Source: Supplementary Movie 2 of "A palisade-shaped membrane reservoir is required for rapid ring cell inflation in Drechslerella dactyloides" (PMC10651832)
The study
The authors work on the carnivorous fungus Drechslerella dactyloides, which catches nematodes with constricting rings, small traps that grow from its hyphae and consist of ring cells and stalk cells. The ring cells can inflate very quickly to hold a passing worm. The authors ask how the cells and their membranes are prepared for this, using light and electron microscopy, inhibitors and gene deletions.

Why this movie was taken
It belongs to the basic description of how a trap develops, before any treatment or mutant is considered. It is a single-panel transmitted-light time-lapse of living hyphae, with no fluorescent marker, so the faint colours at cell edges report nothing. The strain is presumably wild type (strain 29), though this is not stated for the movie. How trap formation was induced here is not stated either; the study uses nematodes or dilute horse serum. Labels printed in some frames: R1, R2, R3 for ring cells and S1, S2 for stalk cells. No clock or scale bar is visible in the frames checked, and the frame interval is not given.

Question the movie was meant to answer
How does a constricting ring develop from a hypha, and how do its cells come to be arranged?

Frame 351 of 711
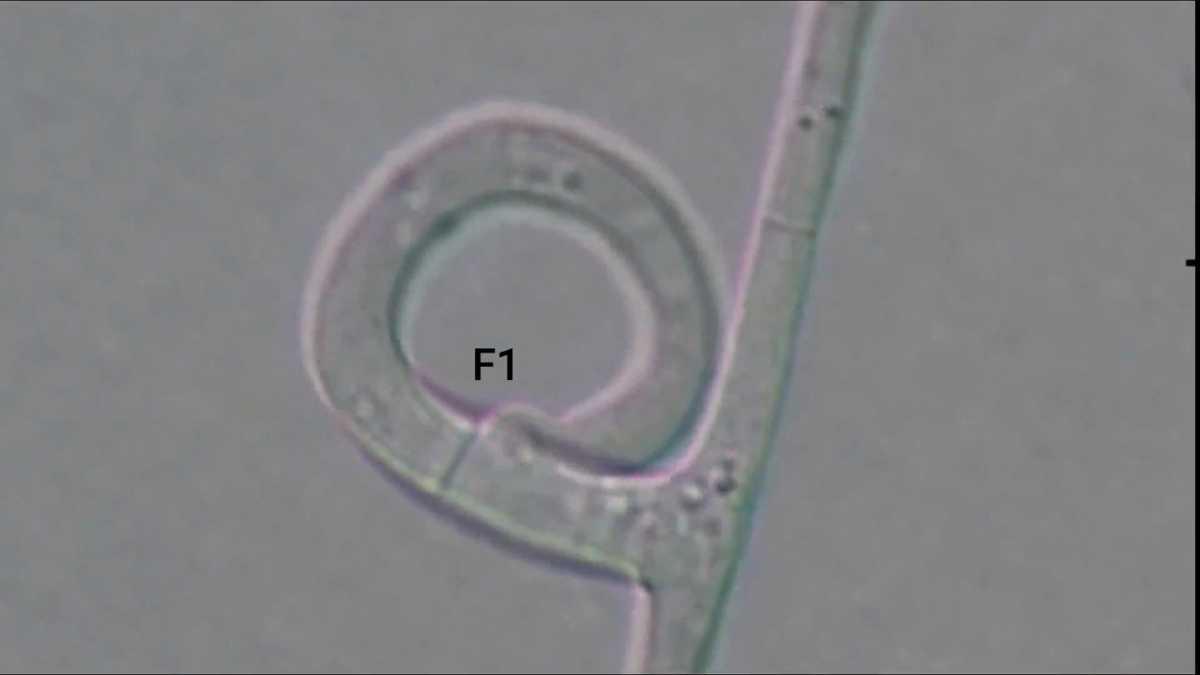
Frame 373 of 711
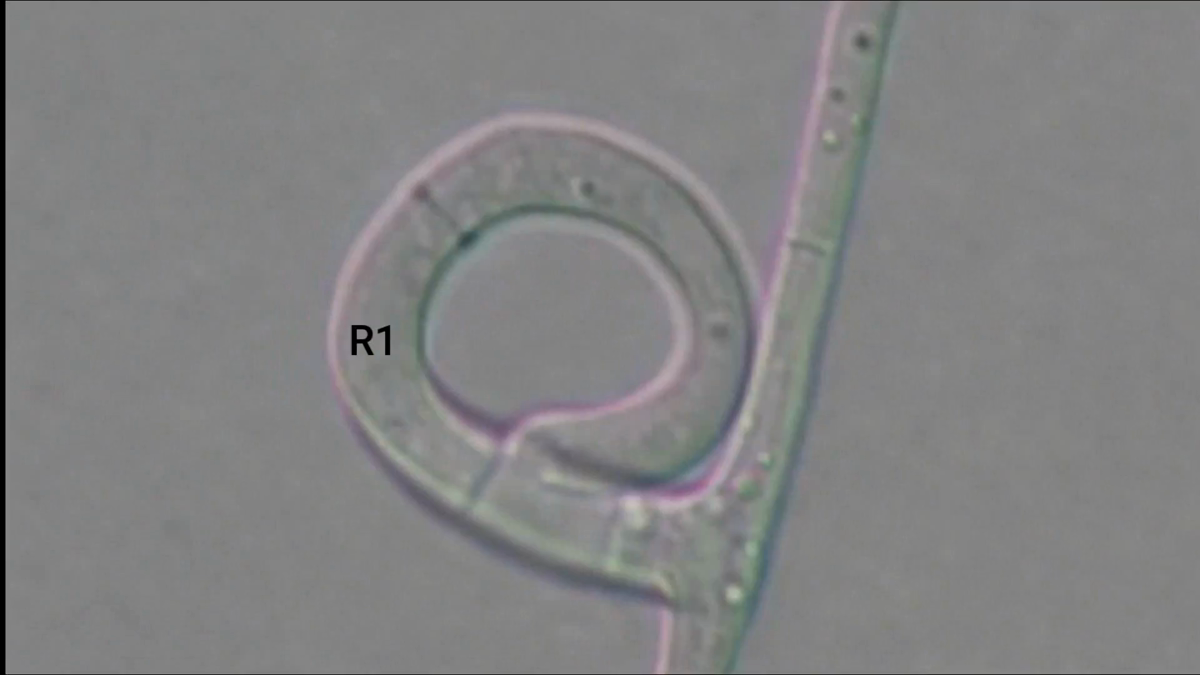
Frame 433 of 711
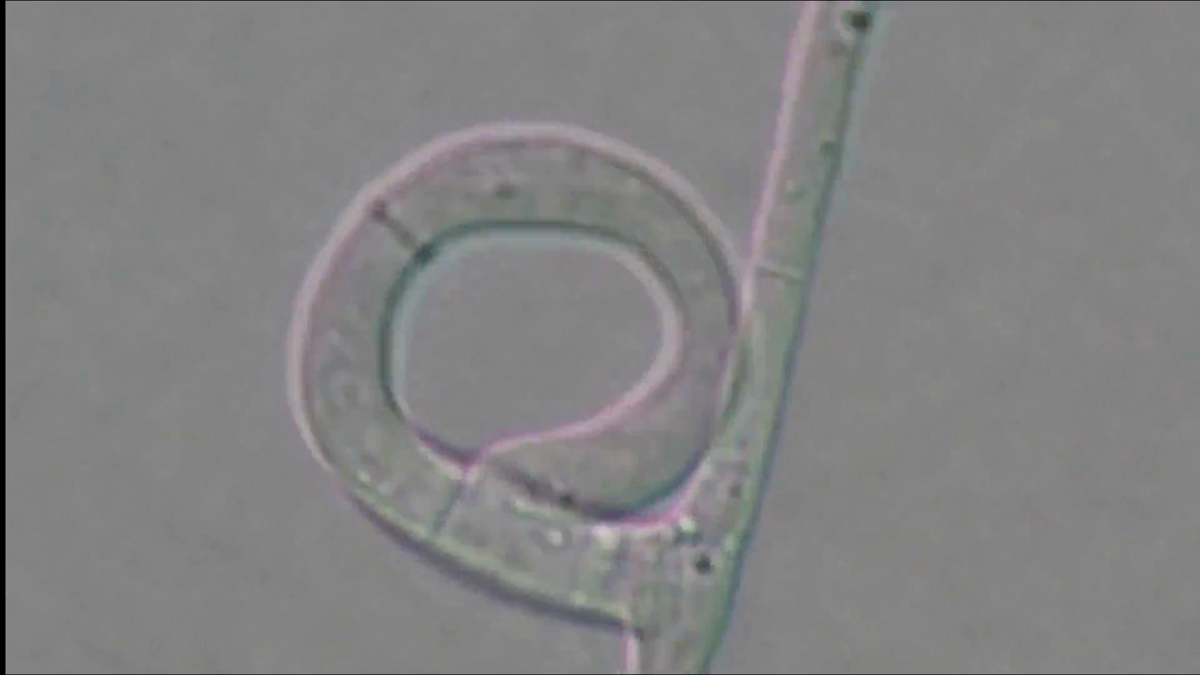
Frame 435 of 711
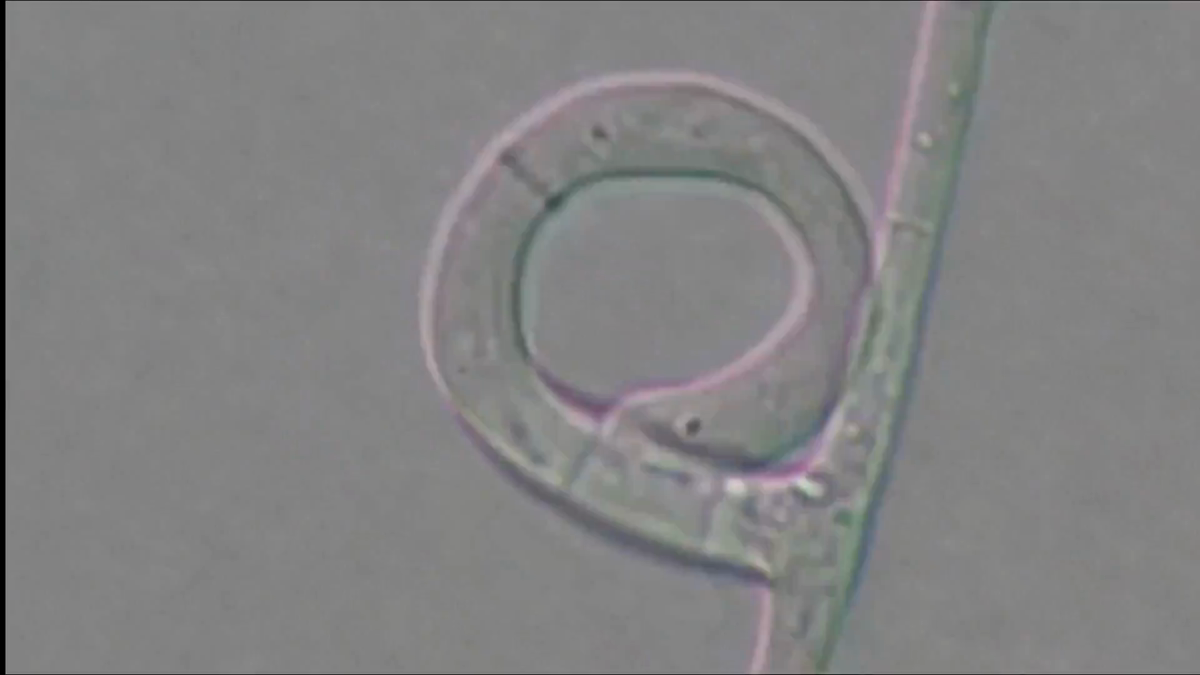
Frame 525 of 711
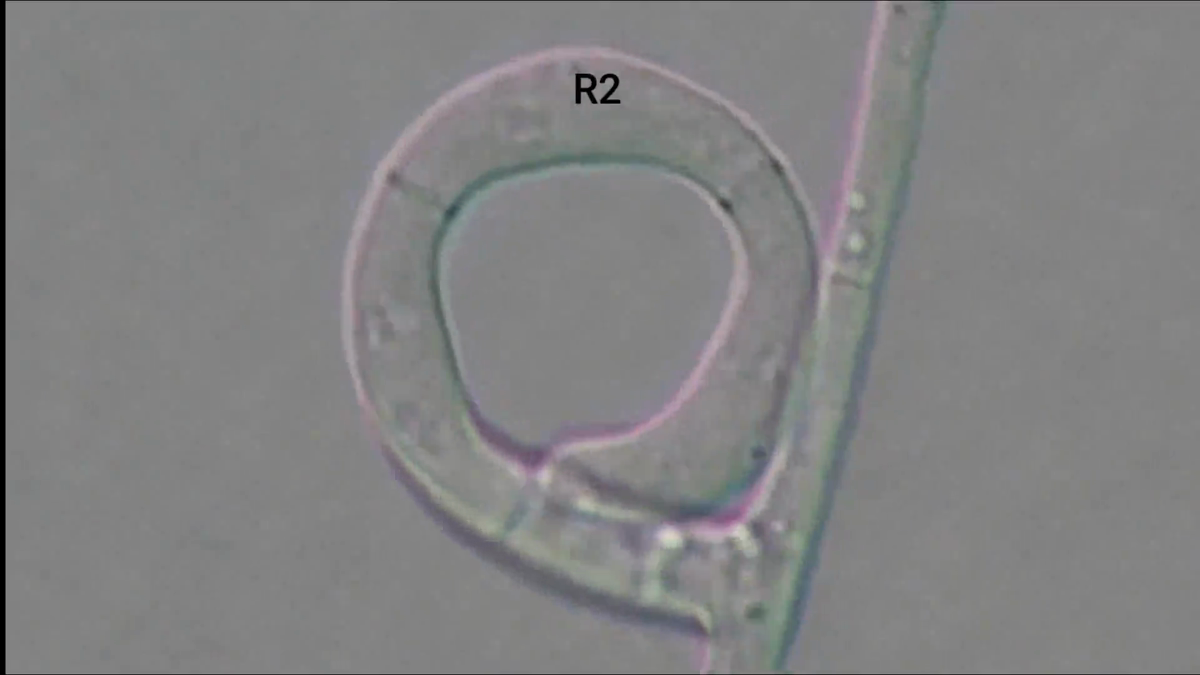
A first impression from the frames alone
Dark paired wall bodies precede both ring septa but are not obvious at the stalk septum. Seen: a dark body sits on the inner wall at the future R1–R2 site by about 315–345, before any line is visible (366–373). Paired bodies are present at the R2–R3 site by about 480–508, before its line is clear (525–543). They persist at the septum ends. The stalk–ring septum, formed near 150, shows no comparable bodies. Inference: ring septa may carry a collar or thickened rim, or persistent septation machinery, that stalk septa lack. This could reinforce walls that must withstand rapid inflation.

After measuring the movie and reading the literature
Cross-walls in a fungal trap start as dots
In one worm-catching fungal ring, both cross-walls between ring cells first showed as two facing dark spots on opposite walls before a line appeared, most likely a growing rim seen edge-on; whether stalk cross-walls really differ could not be settled.

What could not be tested comes first: nothing here is stained, the stalk septum was out of focus just before it appeared, and no other movie shows septa forming. The cause, and any ring-stalk difference, are therefore inference.

A constricting ring is divided into three cells by two cross-walls. In this one ring, at both sites (2 of 2), dark bodies appear on facing walls before a line joins them. At R1-R2 the walls are unmarked until frame 315; at 321 both are darker than neighbouring wall by 13 and 11 grey levels against a spread of about 3, and the line is clear from 369. Line values at 333-345 are weakly dark, so a faint septum might be earlier. At R2-R3 both walls darken at 467-471 and the line is clear at 535-543 (enlarged). The pair appears together, stays through focus changes and remains at the septum ends by eye.

The claim that the stalk septum lacks such bodies is not secure. It has bright end spots: the inner one clear at 145-149, the outer barely above its earlier baseline. By score the inner spot falls to baseline from 151; by eye bright ends remain to 633. Frames 129-143 are blurred and focus jumps at 145, so no stalk lead can be given. The opposite contrast may be optical, since septum ends vary within single rings in the paper's stills. Against that, the outer R1-R2 body is dark beside a bright band, so contrast does not simply follow the wall.

The simplest reading is a septum growing inwards from an annular rim, which in optical section is two dots and later a line. In Neurospora a cortical ring marks the site minutes before membrane ingrowth and then constricts as wall is built. A collar that resists inflation is not excluded; the electron micrographs show no clear ring-ring septum.

The paper marks the two ring septa in Fig. 1a, from this same trap, without describing how they form. The supplementary text and review file, as far as read, are silent. Three other movies cannot test it. Searches found no account of septation in constricting rings, so what is new is only the order of events at two septa, a small instance of a familiar process. A wall stain and focus series through all three septa would settle the rest.

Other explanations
1) A ring-specific collar or thickened rim. For: strong persistent dark bodies at 2 of 2 ring septa; stalk end spots are weaker and bright. Against: the single stalk septum has end spots too; uninflated rings in Fig. 1j and WT in Fig. 4h lack consistent dark beads, though some junctions there and in Fig. 5 are dark or flared. Fig. 2 EM does not clearly show a ring-ring septum. About 15%.
2) Persistent septation machinery visible after closure: not testable in transmitted light; about 5%.
3) Woronin bodies or granules parked at the wall. For: mobile dark granules of similar size exist. Against: paired, facing and wall-fixed before a septum. About 3%.
4) Pure refraction at a finished septum-wall junction. Against for early dots: they lead the clear line by about 48 and 65 frames. Possible for the persistent ones. A very thin septum, present but invisible, is a variant not excluded: weak line scores at 333-345 and 505-527 allow it.
5) Compression or focus artefact: same sites over many frames and through focus changes; unlikely.

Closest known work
PMC4011870 (opened, passages) is nearest: in Neurospora a cortical actomyosin tangle and ring precede membrane ingrowth by about 3-5 min, then constrict with wall building. Same: the site is marked at the cortex before the septum spans the hypha. Differs: fluorescence, another species, ordinary hyphae. Left as new: only the dots-then-line order at 2 septa of one constricting ring. PMC9769606 (opened, passages): D. dactyloides DdVam7; septum number only. PMC10651832 (source, opened). PMC5656841, PMC2690989, PMC5345055 (search only): Woronin bodies at the septal pore. No paper found on septation in constricting rings.

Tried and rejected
Polar unwrapping failed. Dark-spot tracking lost the sites at the 371-373 and 541-543 image jumps; its traces were discarded. A first registration sheet missed the R1-R2 site. Sites placed by eye with matched wall references were used instead. The mid-line score misses the stalk line that is visible by eye (+8.0 to -5.7 at 149-183), so it is not used there, and its failure there limits trust in its late onset at the ring sites; enlarged frames agree with the ring order. Other movies are too coarse or show inflated rings.

